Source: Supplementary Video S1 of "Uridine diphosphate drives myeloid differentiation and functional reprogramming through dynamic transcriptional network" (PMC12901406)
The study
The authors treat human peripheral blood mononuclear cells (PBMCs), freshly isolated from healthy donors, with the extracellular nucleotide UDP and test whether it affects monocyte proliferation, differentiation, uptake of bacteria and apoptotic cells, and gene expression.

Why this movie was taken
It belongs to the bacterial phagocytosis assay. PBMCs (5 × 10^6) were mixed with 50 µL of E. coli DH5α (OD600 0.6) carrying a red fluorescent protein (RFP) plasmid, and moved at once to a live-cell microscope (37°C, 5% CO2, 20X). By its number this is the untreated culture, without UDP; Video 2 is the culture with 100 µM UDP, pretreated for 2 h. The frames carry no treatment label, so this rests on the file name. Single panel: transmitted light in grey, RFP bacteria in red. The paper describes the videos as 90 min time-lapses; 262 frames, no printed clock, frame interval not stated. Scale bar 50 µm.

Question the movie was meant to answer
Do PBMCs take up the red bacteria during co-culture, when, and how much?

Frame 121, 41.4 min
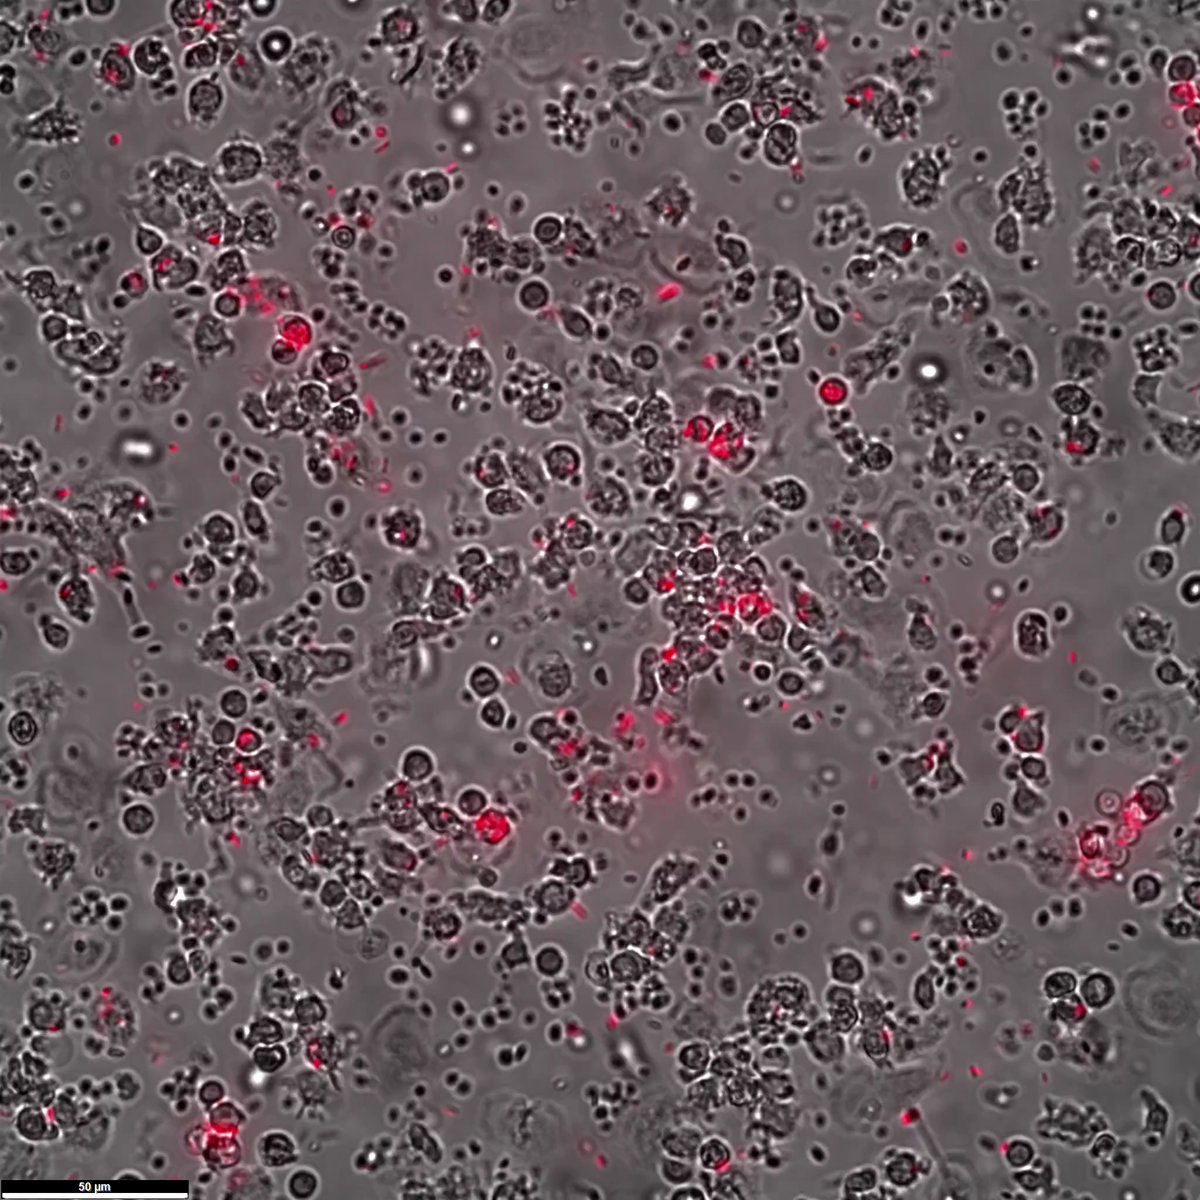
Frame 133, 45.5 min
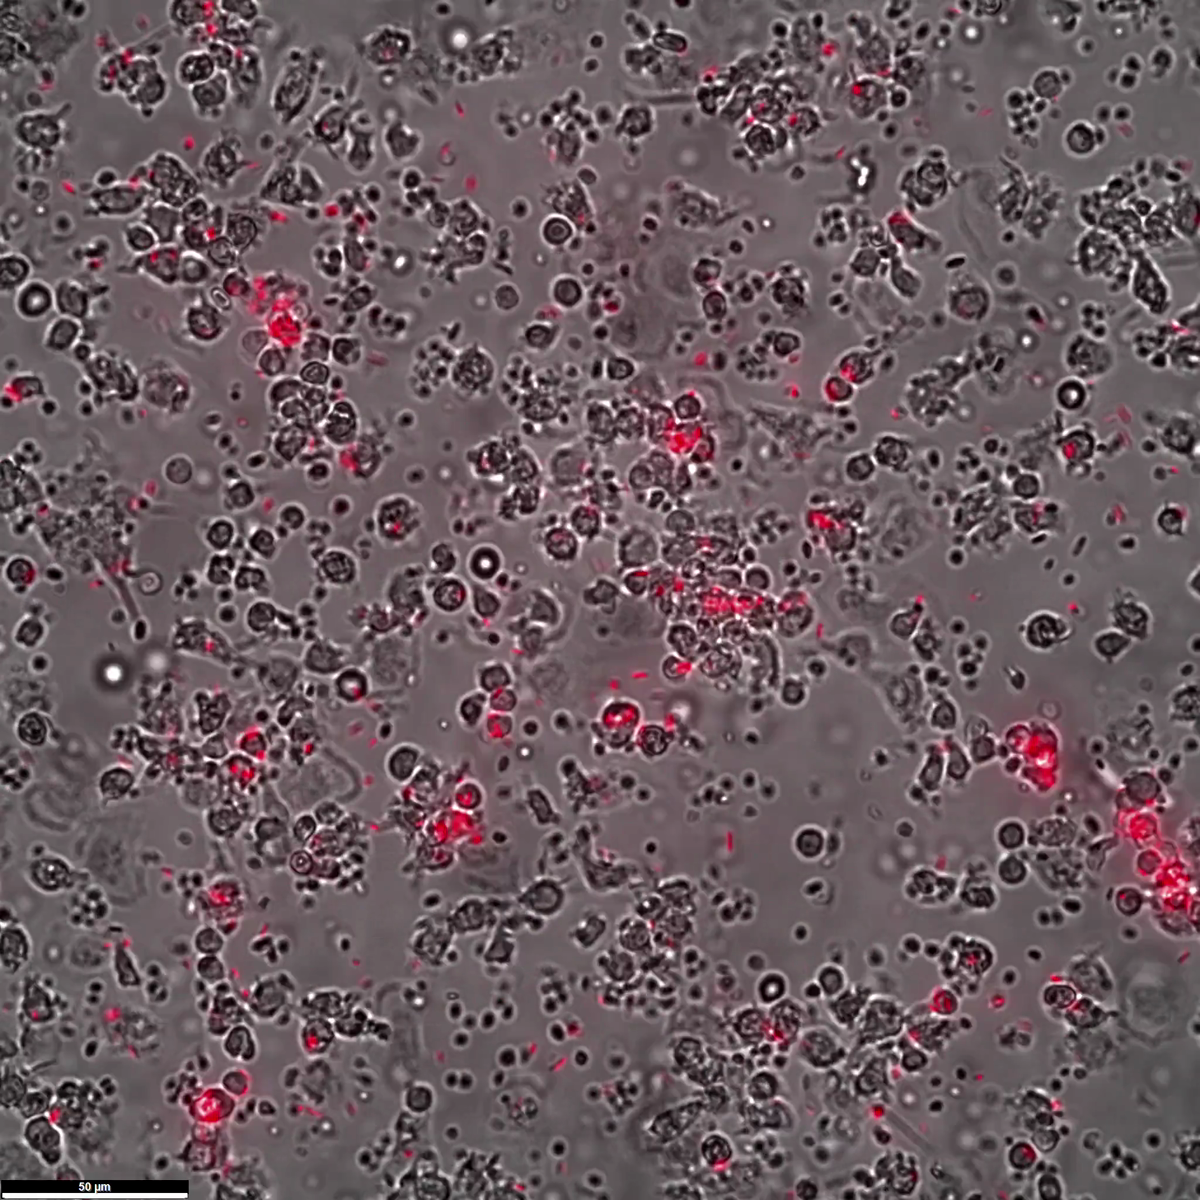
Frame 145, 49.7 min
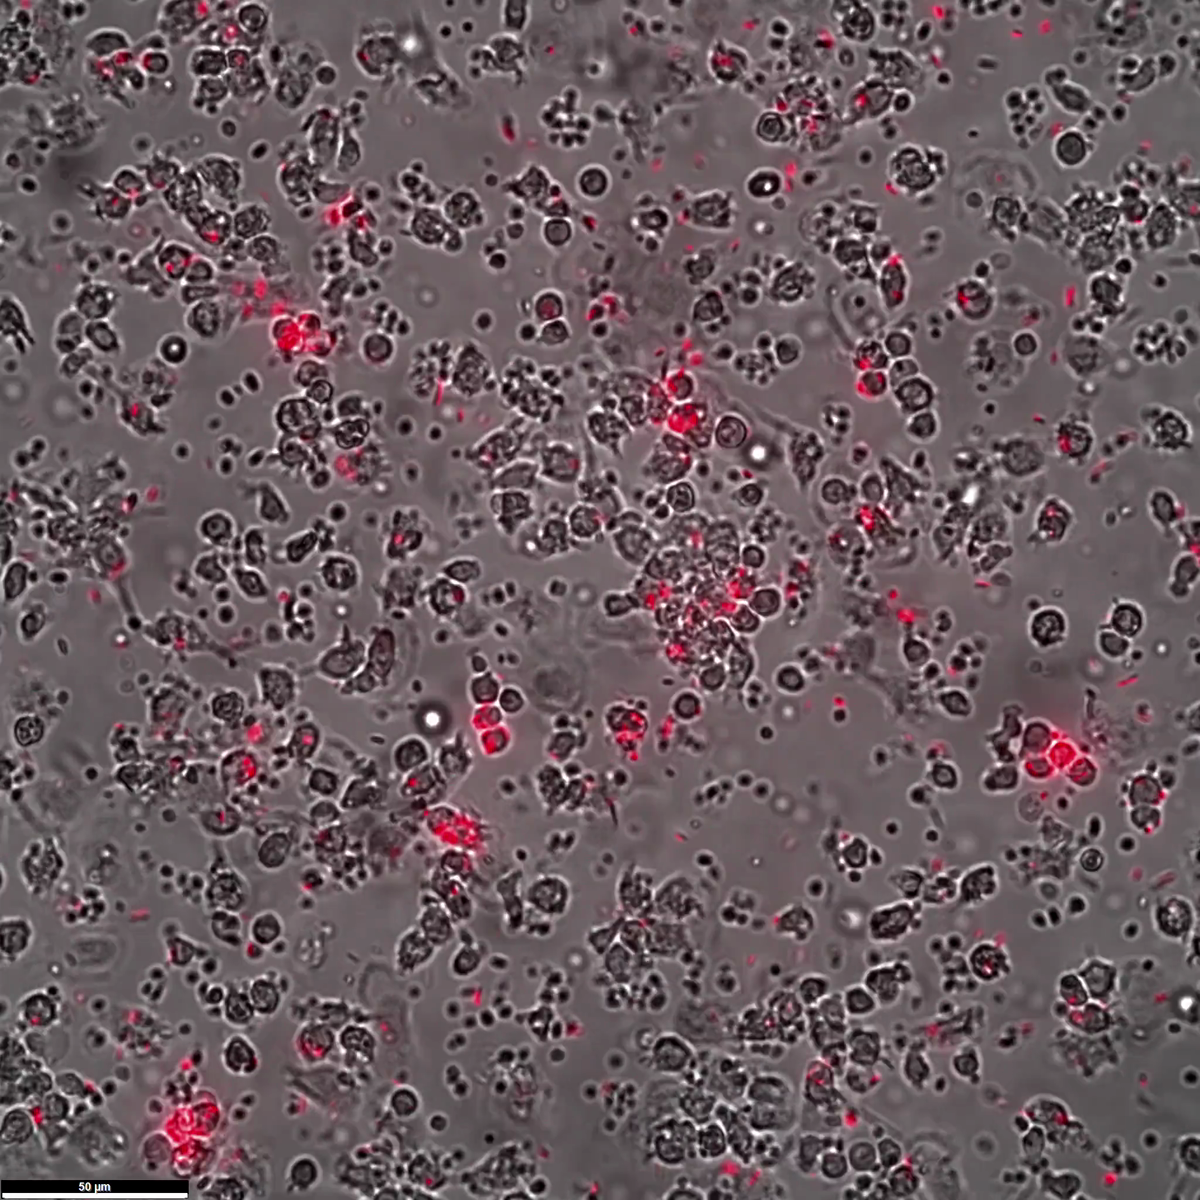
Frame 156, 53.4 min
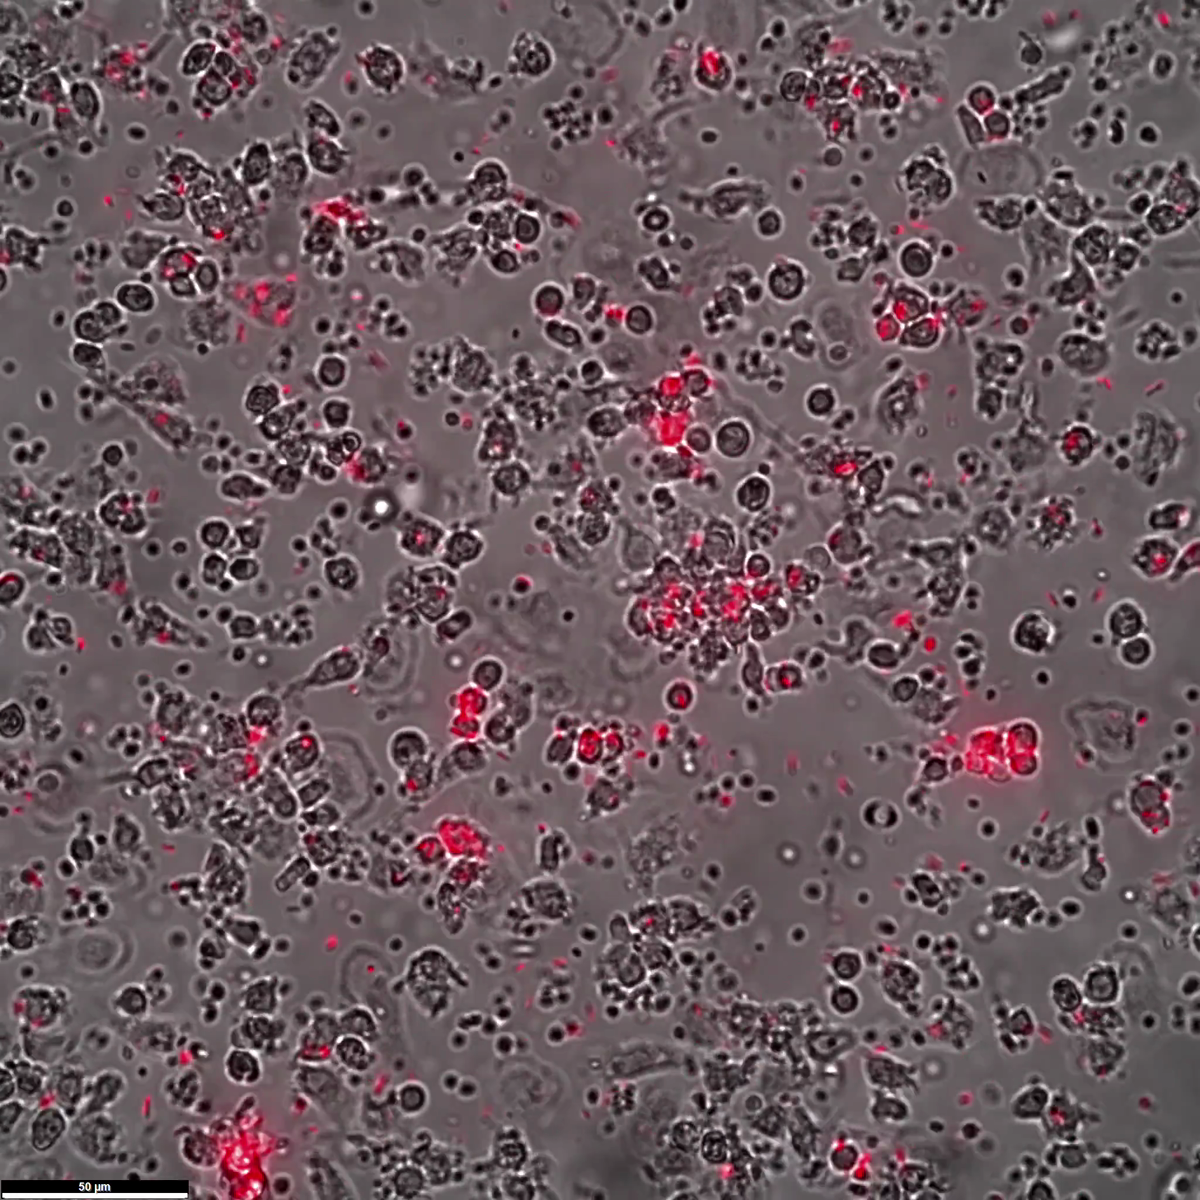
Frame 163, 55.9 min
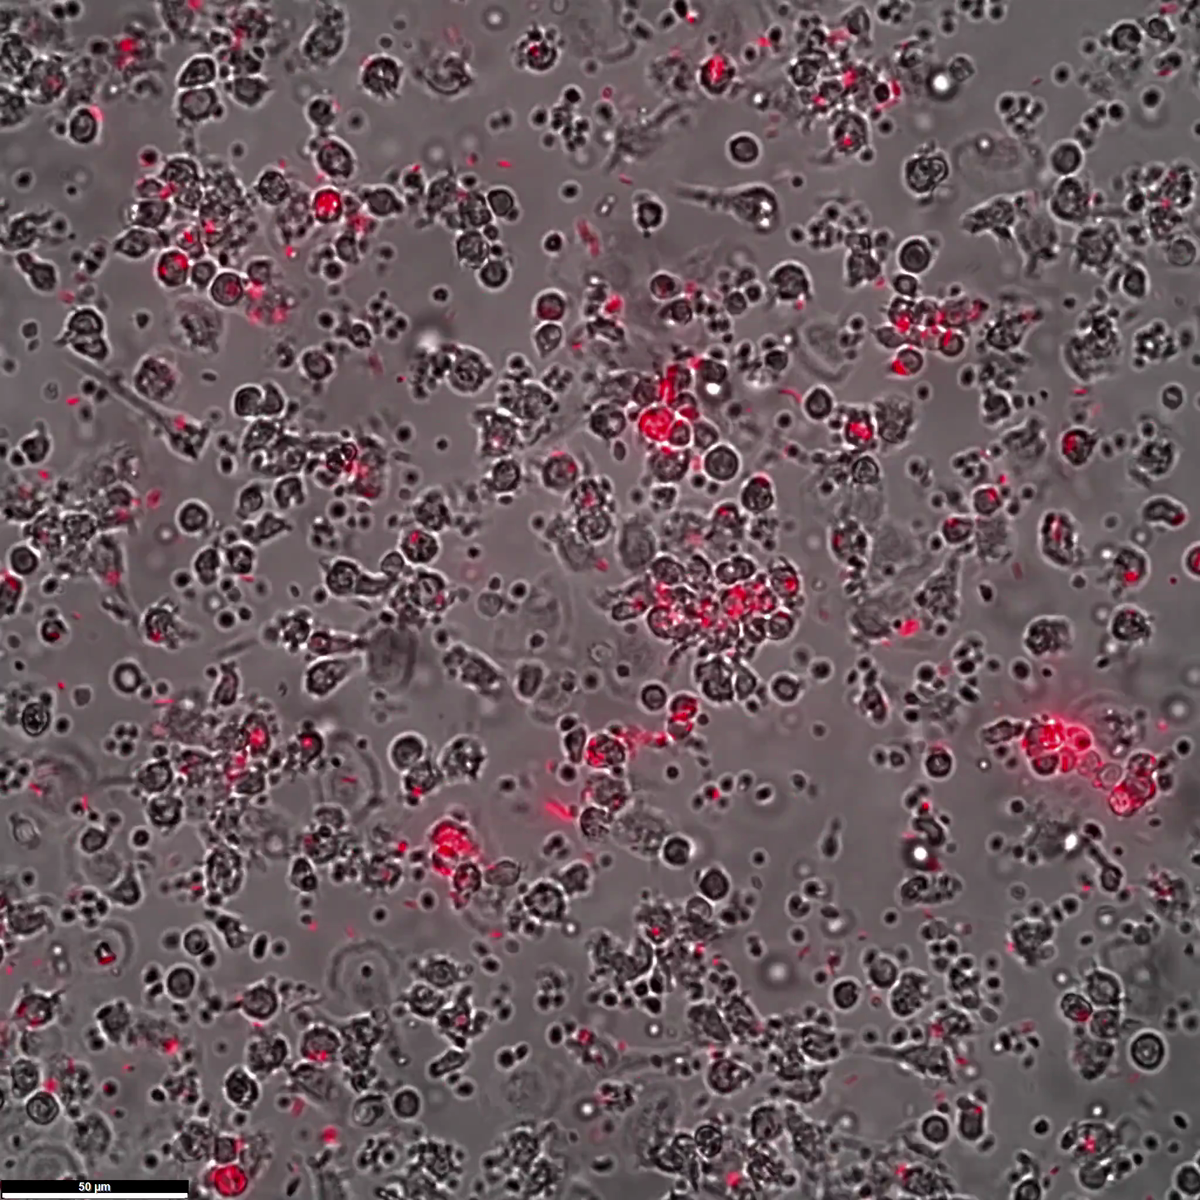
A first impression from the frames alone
Bacteria-coated cells form a flexible raft that folds, breaks, grows and leaves within one frame interval. Seen: RFP-outlined round cells form strings at 41-46 min, a clump that opens into a chain by about 55 min, a lobed mass by 63-67 min and a dense body at 69-70 min, which is absent at 70.3 min. Dark interiors with RFP outlines and contacts favour coating over filled phagosomes. Inference: bacteria act as multivalent bridges, as in agglutination, through fimbriae, antibody, complement or platelets. Agglutination concentrates bacteria, but here it also exports a large share of the load from the field without digestion. The background predicts uptake by single cells, not collective coating. Drift clearly drives much of the motion.

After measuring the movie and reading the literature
A bacteria-laden cell clump grows, then vanishes
In a dish of human blood cells and red bacteria, one red clump grew over about 25 minutes and then left the view between two frames, taking about a fifth to two fifths of the visible red signal; nearly all large cell groups at the start had little or no red, so bacteria are not needed for cells to group.

The cause of this clump cannot be settled here: there is no bacteria-free culture, no stain for outside bacteria, no z-stack and no measured flow. What can be shown is how one clump grew and left.

Between frames 130 and 204 a red clump near the right edge grows from about 1,500 to 11,000 pixels. At frame 205 it is gone while its neighbours stay put. Image shift and frame difference are ordinary and no blurred glow remains, so it left. Bright red in the field drops 36%, the largest single-frame fall in the movie. The clump held 19% to 41% of the red, depending on threshold. This is one loss in one movie; Video 2 shows similar drops.

It is not one raft that folds and breaks. A separate string swings onto the clump at frame 134 and is gone at 135. A second lobe joins by frame 167, and most of the enlarged mass has gone by 170. A third gain, frames 183-189, stays. So one of three large gains was kept in full. Growth was not only capture either: over frames 137-155 the clump brightens slowly with no large piece arriving, and small steps give about a quarter of the net gain. That speaks for loading with bacteria in place.

Coating rather than uptake is not established. Some cells look outlined, but others are as red inside as at the edge. Bright halos mask red and the red channel clips. A projection cannot show uptake either.

Are bacteria the glue? At frame 1, 18 of 19 large cell groups here and 14 of 14 in Video 2 are under 2% red, all larger than the raft's main part by the same method. Bacteria are not needed for cells to group. This test is limited: it merges settled neighbours, cells had already met bacteria, and Video 2 cells had UDP. Glue in the flexible red strings stays possible. Drift with weak anchoring is my preferred reading, at about 65%.

The paper scores red as intracellular and, in the passages found, does not mention clumps. Figure 4A shows what appears to be this clump at 60 min and not at 90. At frame 175 (60 min) it held 12-21% of the red, so a passing clump can sway one field, though the paper averaged several. The nearest paper opened describes platelet-E. coli aggregates in fixed samples. What is left as new is a time-lapse example, mainly a caution for the assay.

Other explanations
1. Bacteria as glue (agglutination through fimbriae, antibody, complement): about 25%. For: red at contacts in strings (f121-134), red pieces meeting a red clump. Against: 32 of 33 large cell groups at frame 1 are almost free of red, so glue is not needed for grouping; whether it makes the flexible red strings is open. 
2. Active gathering of phagocytes (swarming): about 6%. Against: large additions are abrupt masses. For: small slow gains (f137-155) do not exclude single cells joining. 
3. Focus loss, splice or stage jump: under 3%. Against: checks. 
4. Lysis in place: about 1%. Against: no debris or diffuse red at f205.

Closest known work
Nearest opened: PMC9659130 (passages), electron microscopy of human platelets with E. coli, including a K12 strain. Same: E. coli with blood-cell aggregates. Differs: fixed, washed platelets, no leukocytes. 
PMC11962235 (passages): monocyte-platelet aggregates in human PBMCs. Same: mixed aggregates occur in PBMC preparations. Differs: no live bacteria imaged. 
PMC7568703 (passages): neutrophils facing bacterial aggregates, E. coli included; large ones are poorly eaten. Differs: the aggregates are bacterial. 
PMC8152805 (not opened): leukocyte swarming. PMC5309269 (not opened): FimH adhesion and agglutination. 
Left as new: only a time-lapse example of a laden PBMC clump leaving the field in a phagocytosis assay; searches in checks found none.

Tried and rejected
Splice, stage shift and defocus for the loss (rejected). One continuous raft (rejected). Growth by capture alone (rejected: slow in-place gain). Rim versus inside from the merge (unusable). One threshold for the lost share (replaced by five). Scale bar extraction (unusable; sizes stay in pixels). One segmentation returned nothing and was rerun. Linking missed the clump at f168 in a check, so the steps at f168-169 there are partly a tracking gap.

